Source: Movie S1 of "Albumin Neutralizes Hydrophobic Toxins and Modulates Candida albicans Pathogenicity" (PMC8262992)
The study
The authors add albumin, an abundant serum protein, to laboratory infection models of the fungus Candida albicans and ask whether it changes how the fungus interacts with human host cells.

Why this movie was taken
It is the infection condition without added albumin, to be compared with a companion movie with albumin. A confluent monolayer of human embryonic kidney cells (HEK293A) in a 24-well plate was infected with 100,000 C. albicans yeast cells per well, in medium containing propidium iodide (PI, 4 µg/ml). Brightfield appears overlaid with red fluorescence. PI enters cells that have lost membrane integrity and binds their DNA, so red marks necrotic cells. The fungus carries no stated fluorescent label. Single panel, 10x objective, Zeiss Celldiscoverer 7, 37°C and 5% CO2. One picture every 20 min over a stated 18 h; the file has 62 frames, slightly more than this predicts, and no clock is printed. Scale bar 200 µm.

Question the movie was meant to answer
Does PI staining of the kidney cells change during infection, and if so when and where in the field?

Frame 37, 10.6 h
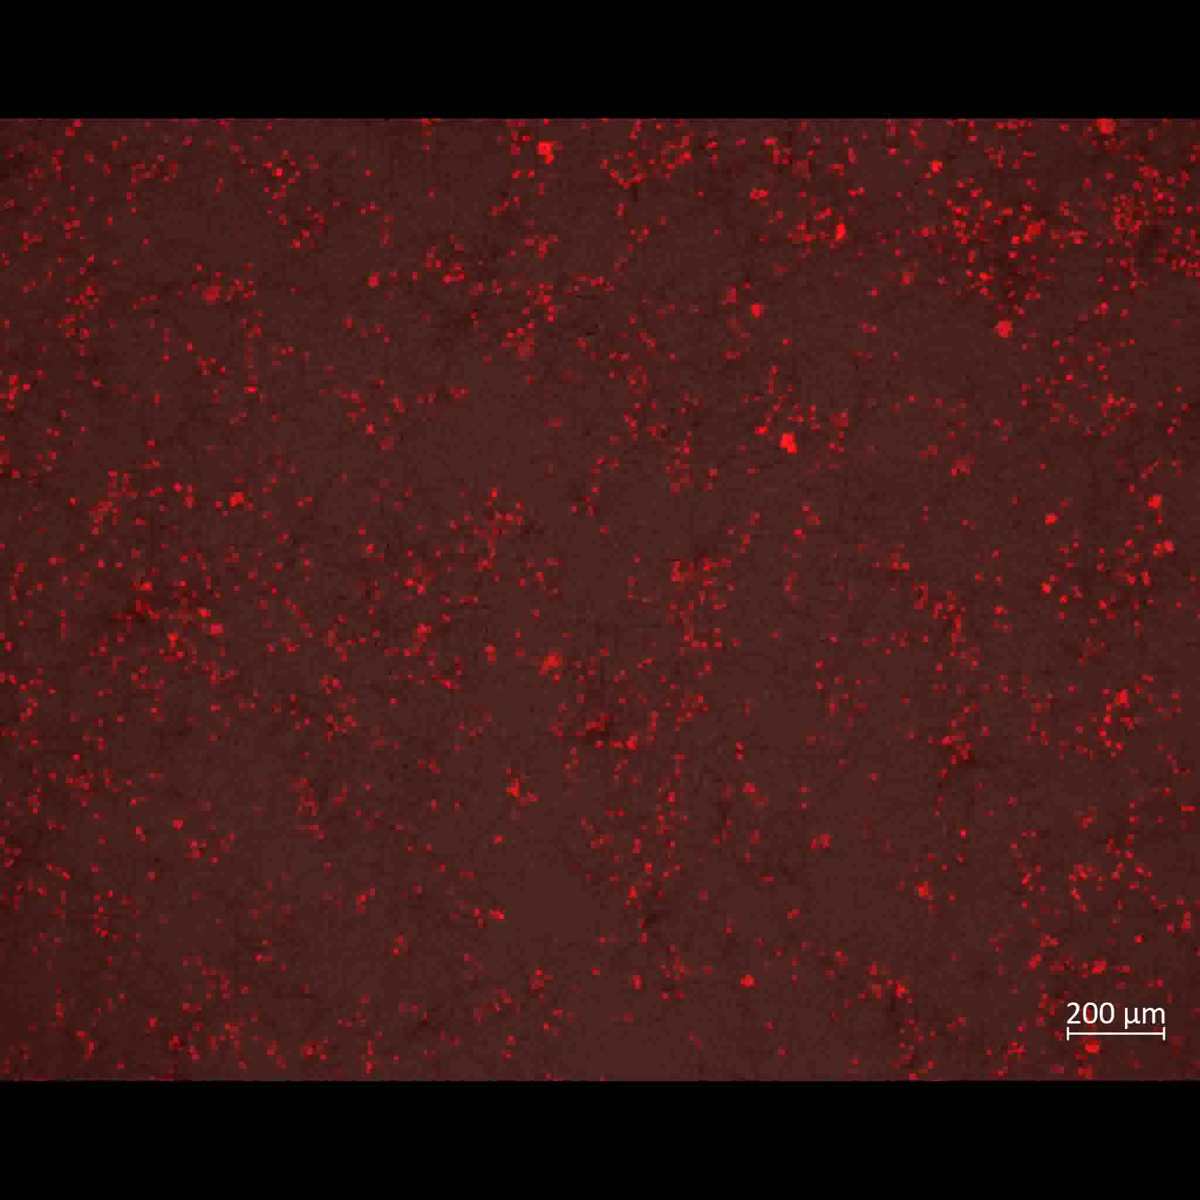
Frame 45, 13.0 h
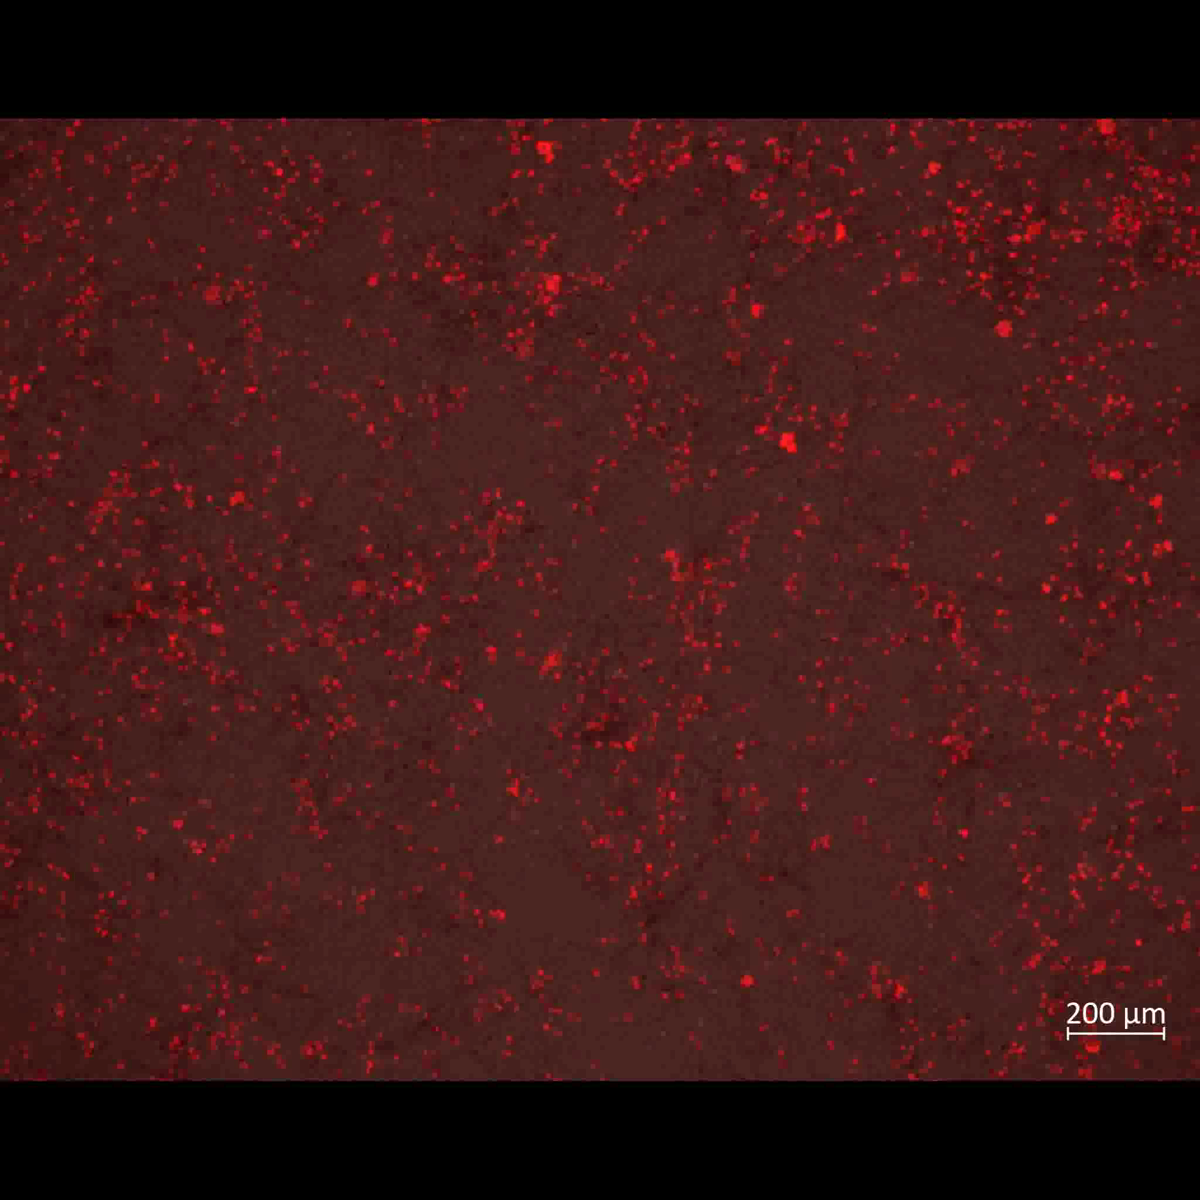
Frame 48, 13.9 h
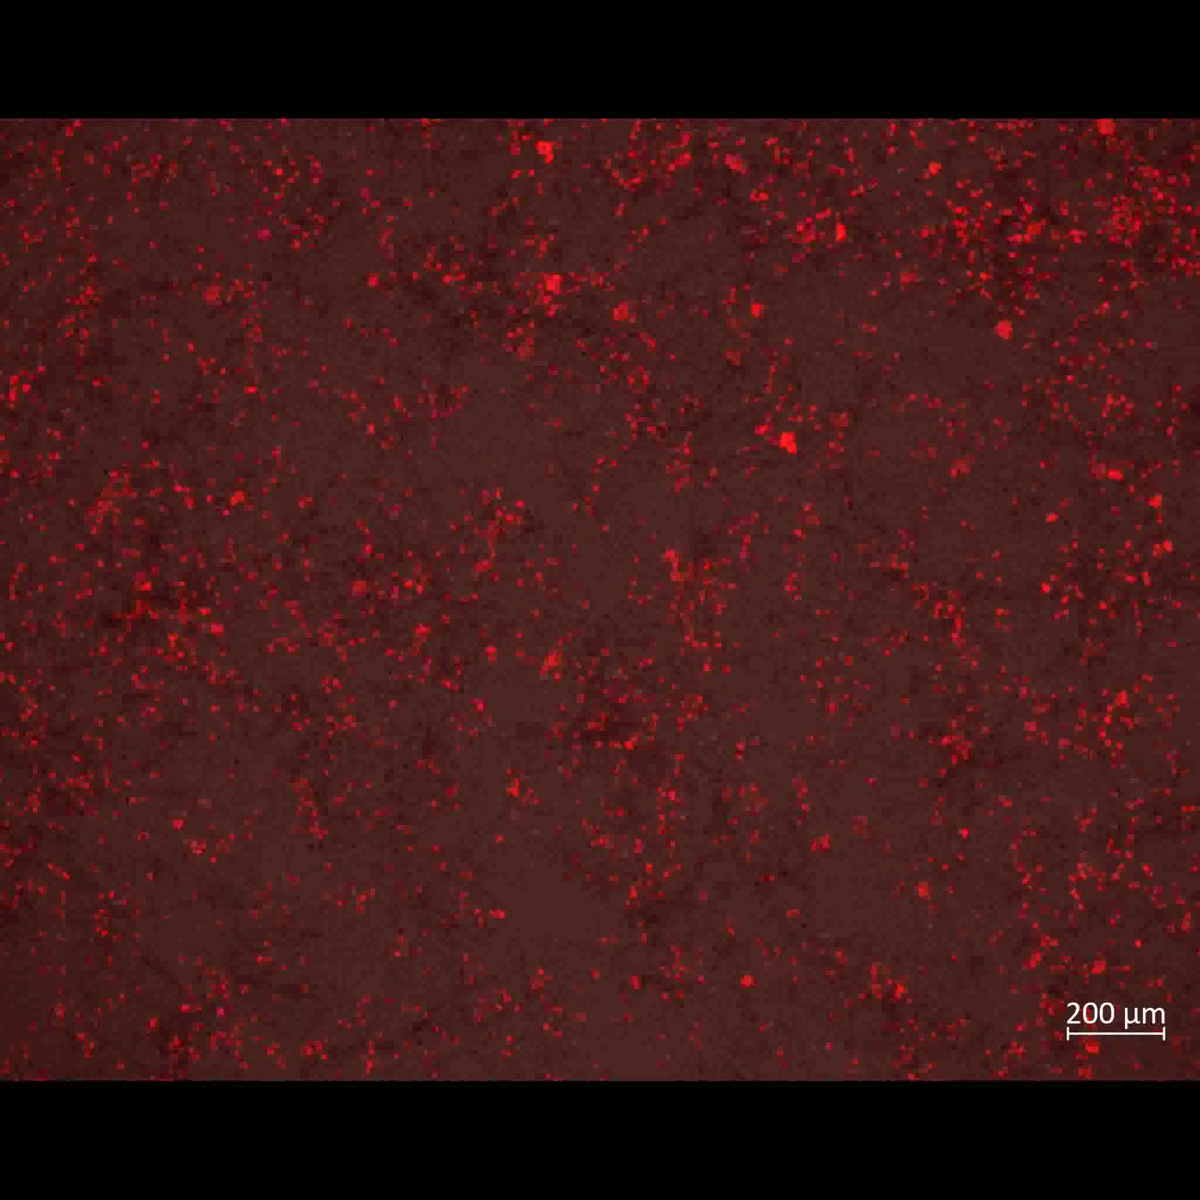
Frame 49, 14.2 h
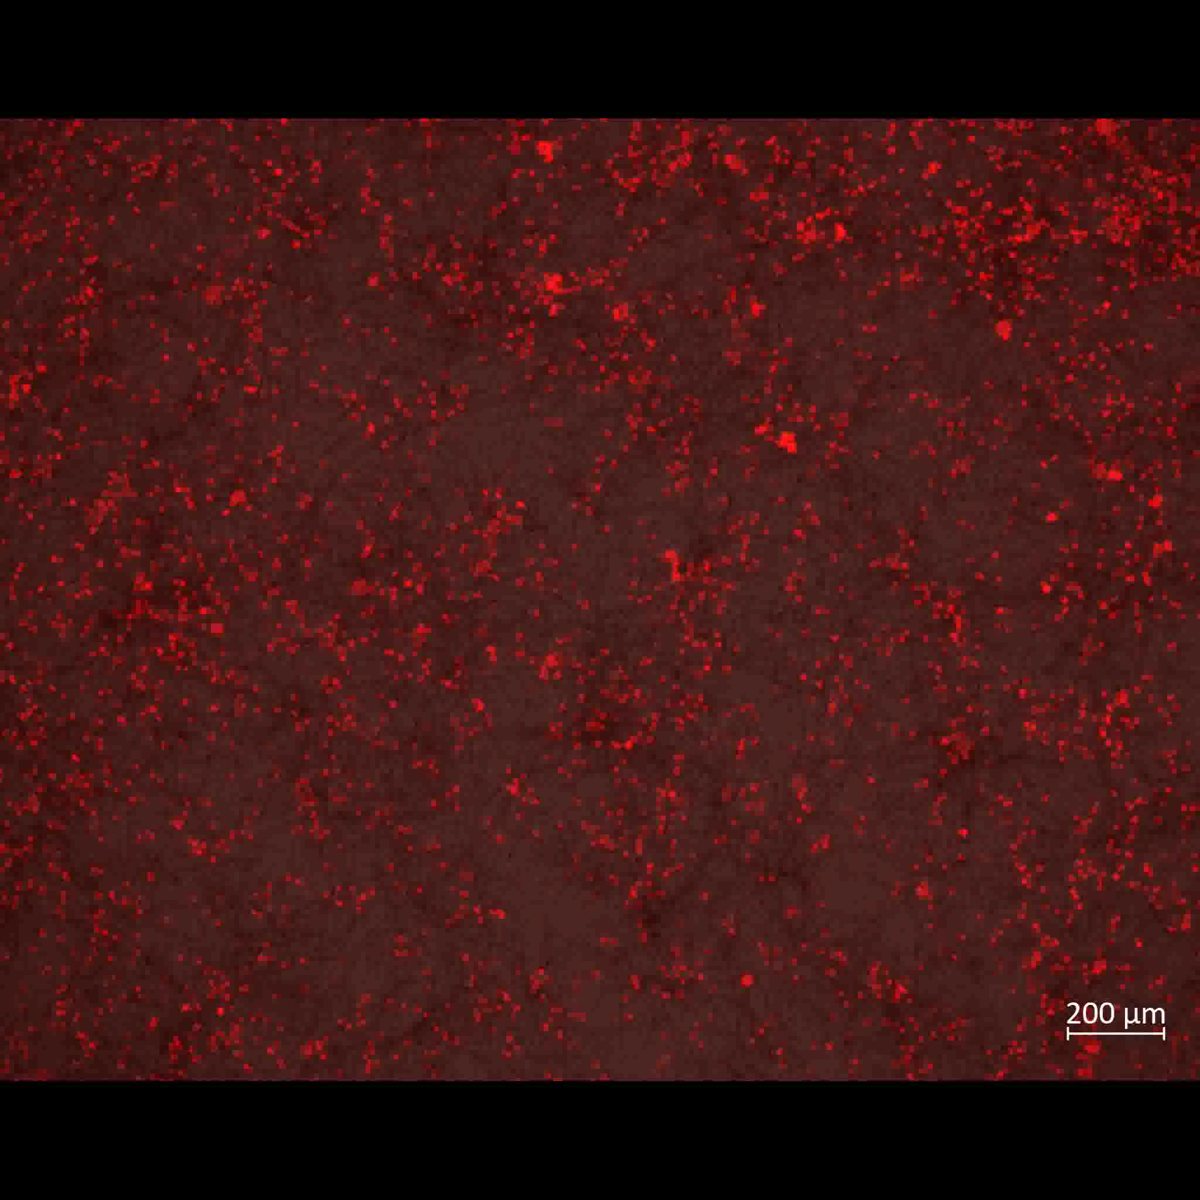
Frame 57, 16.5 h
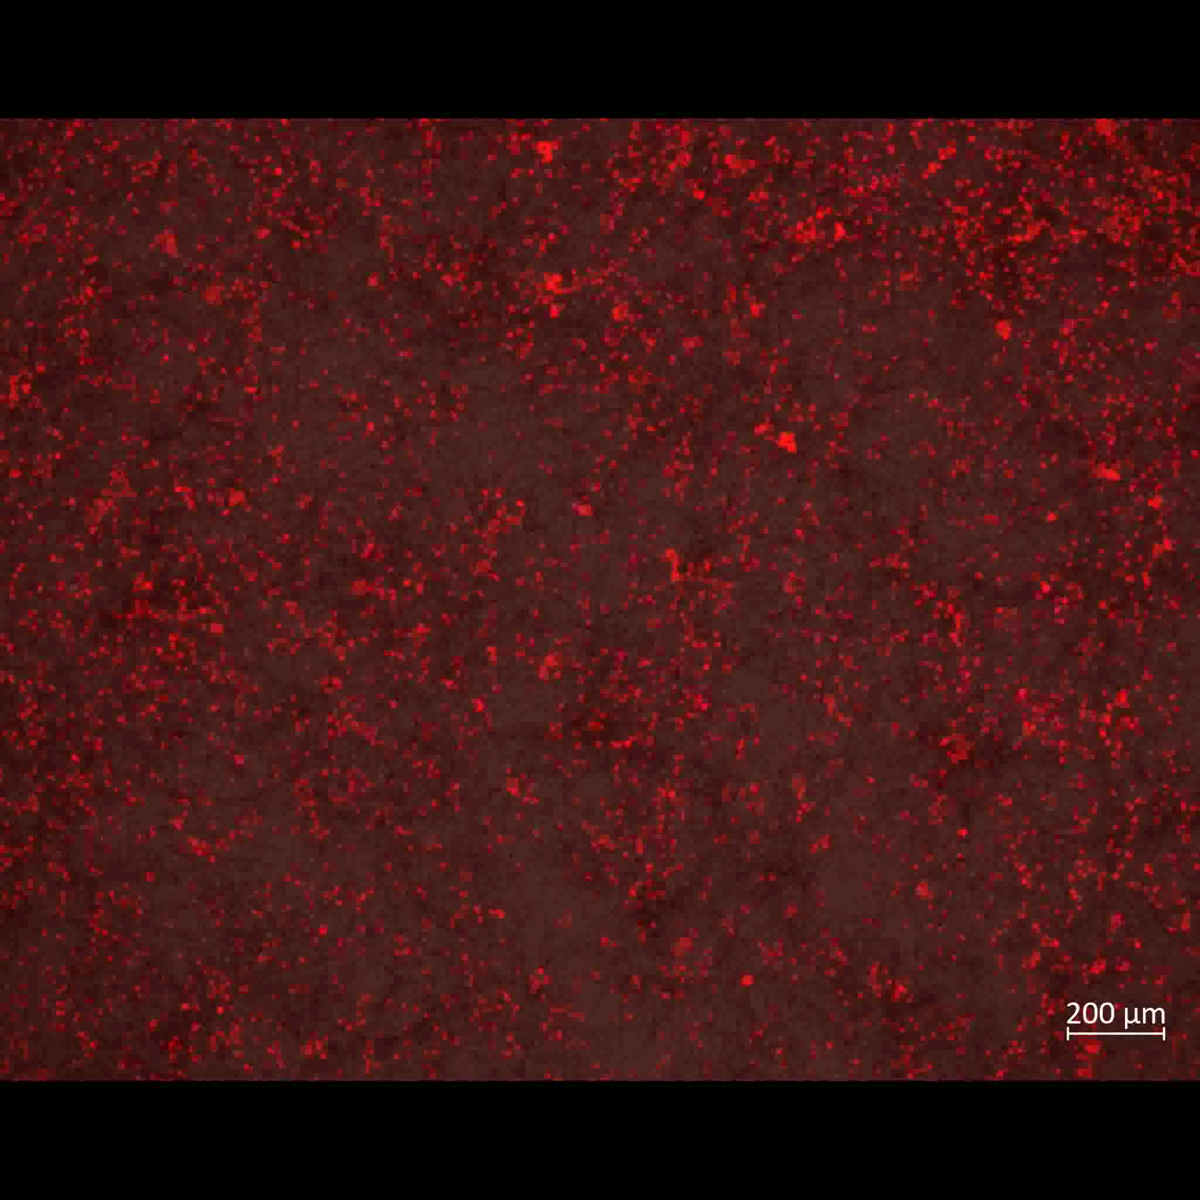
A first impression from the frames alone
Probable fungal cover and host membrane failure come apart: dark texture spreads over tissue where most cells still exclude PI. Seen: dark texture thickens from about 10.6 h and by 14.2 h crosses areas with few PI-positive nuclei. At 18 h, patches near the centre and lower centre still hold roughly half the density of dead cells found at the upper right. In the companion movie with albumin, dark masses also spread while far fewer cells became PI-positive. Known: hyphae can cross some host cells without breaching the membrane, and epithelial cells can repair candidalysin damage. Inference: hyphal presence alone may not set the killing rate. A second variable, such as local toxin dose in the invasion pocket, time since contact, fungus lying above rather than inside cells, or host repair capacity, may decide which covered cells fail. The texture is not proven to be fungus, and compression hides dim nuclei.

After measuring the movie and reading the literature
Dead kidney cells mostly follow the fungal cover
In this movie dead kidney cells are commonest where the dark, probably fungal, cover is thickest; cover explains only part of the pattern, and the clear separation of cover from death appears with albumin, which the source paper already explains.

What cannot be tested comes first. The fungus is unlabelled, there is no uninfected movie, single-cell contact cannot be timed in this compressed file, and PI-negative cells cannot be counted. The file renews its picture only every 12 frames, and 10.6 h and 14.2 h are renewal frames, so I used only those.

The first reader saw dark texture spread over kidney cells that still exclude PI. Texture does spread (5% to 89% of non-PI pixels darkened between frames 25 and 61), and the lower centre ends with 0.52 of the upper-right density of dead cells. Covered tissue with few dead cells exists but is the minority here: 24 of 333 dark tiles have at most one dead cell at frame 49, and 8 of 470 at frame 61.

The main pattern is that cover and death go together. Darkness and dead-cell count correlate at three of three late renewal frames in each of two movies, surviving local detrending, exclusion of pixels near PI, and a before-growth check; at coarse scale rho reaches 0.85. Dark tiles with few dead cells gain more by the next renewal than light ones in six of six intervals. This fits delay, the reader's own refuting condition, without proving it; partial correlations run both ways.

Several results go against a simple account. The per-tile relation is moderate and weakens at frame 61. Cover history explains only 17% of final counts, and after correcting for it and for early death the upper right still exceeds the lower centre by 1.6 dead cells per tile (p 0.005). The regions were chosen for their death density, nuclei merge, and darkness is a noisy proxy, so a local factor such as toxin dose or repair is possible but unmeasured.

Separation is clear between movies. With albumin 141 of 342 dark tiles have at most one dead cell at the end, and at equal darkness dead cells are about 2.8-3.5 fold fewer. One field per condition proves little, but this is the paper's result: albumin raises fungal CFU while lowering LDH (Fig 4B, C), lowers PI (Fig 2F) and blocks candidalysin, without which the fungus is non-damaging (Fig 5B).

The single-cell idea is also in print: hyphae can cross epithelial cells without membrane breach (PMC9246882), and repair helps cells withstand candidalysin (PMC8755444). What is left is a tile map and an unexplained regional residual in one field. Labelled fungus and uncompressed files are needed.

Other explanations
1. A second local factor within the field (host repair, toxin dose, hyphae above cells): about 25% as a measurable contributor. For: upper right exceeds lower centre by 1.80 peaks per tile after cover history, 1.58 after early PI as well; R2 only 0.17; matched-darkness ratio about 1.3-1.5. Against: two regions in one field, chosen for the outcome; darkness is a noisy proxy for contact, so correction is incomplete; coarse rho reaches 0.85. None of the named factors was measured.
2. Texture is dead or rounded host cells, making the relation circular: about 10% as the main cause. For: unlabelled. Against: in the albumin movie 141 of 342 dark tiles have <=1 PI peak, with branching outgrowth.
3. Shading or PI colour bleed: below 5% as the main cause. Against: no relation before growth, and it survives detrending and an 8-px exclusion.
4. Codec: explains the stepwise timing (very likely), not the spatial relation at refresh frames.

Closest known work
Nearest opened: PMC9246882 (passages). Live imaging of HeLa invasion with galectin-3 and PI; 33% of invasions showed no galectin-3 recruitment, and host death occurred in 92% of damaging versus 41% of no-recruitment events. Same idea at single-cell resolution; different cells, no albumin.
PMC8262992 (source, opened): albumin gives more fungus and less damage by neutralising candidalysin; no within-field map.
PMC8755444 (passages): ESCRT repair and lysosome exocytosis help epithelial cells withstand candidalysin-producing hyphae; the repair mechanism proposed here, not in HEK293A.
PMC5989070 (passages): ece1-null hyphae can translocate with almost no damage.
PMC11104617 (passages): candidalysin more than load or hyphae drives vaginal cell damage; bulk assays.
PMC5072684 (listing only): review, not opened.
Left as new: only a within-field tile map of darkness against PI, which mostly gives the expected positive relation, plus an unexplained regional residual.

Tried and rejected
Onset timing and frame-by-frame lag: the video refreshes only every 12 frames. Lead-lag direction: partial correlations run both ways (main from frame 25: 0.10-0.29 forward, -0.09 to 0.31 backward). Per-frame darkness scaling for comparing movies: replaced by an absolute early baseline, same conclusion. First delay test without a spatial null (its last interval looked weak): replaced by the shift null. Shading and PI halo: tested and rejected. Contact-to-PI delay per cell: not measurable. A check failed on a syntax error and was rerun as a check.

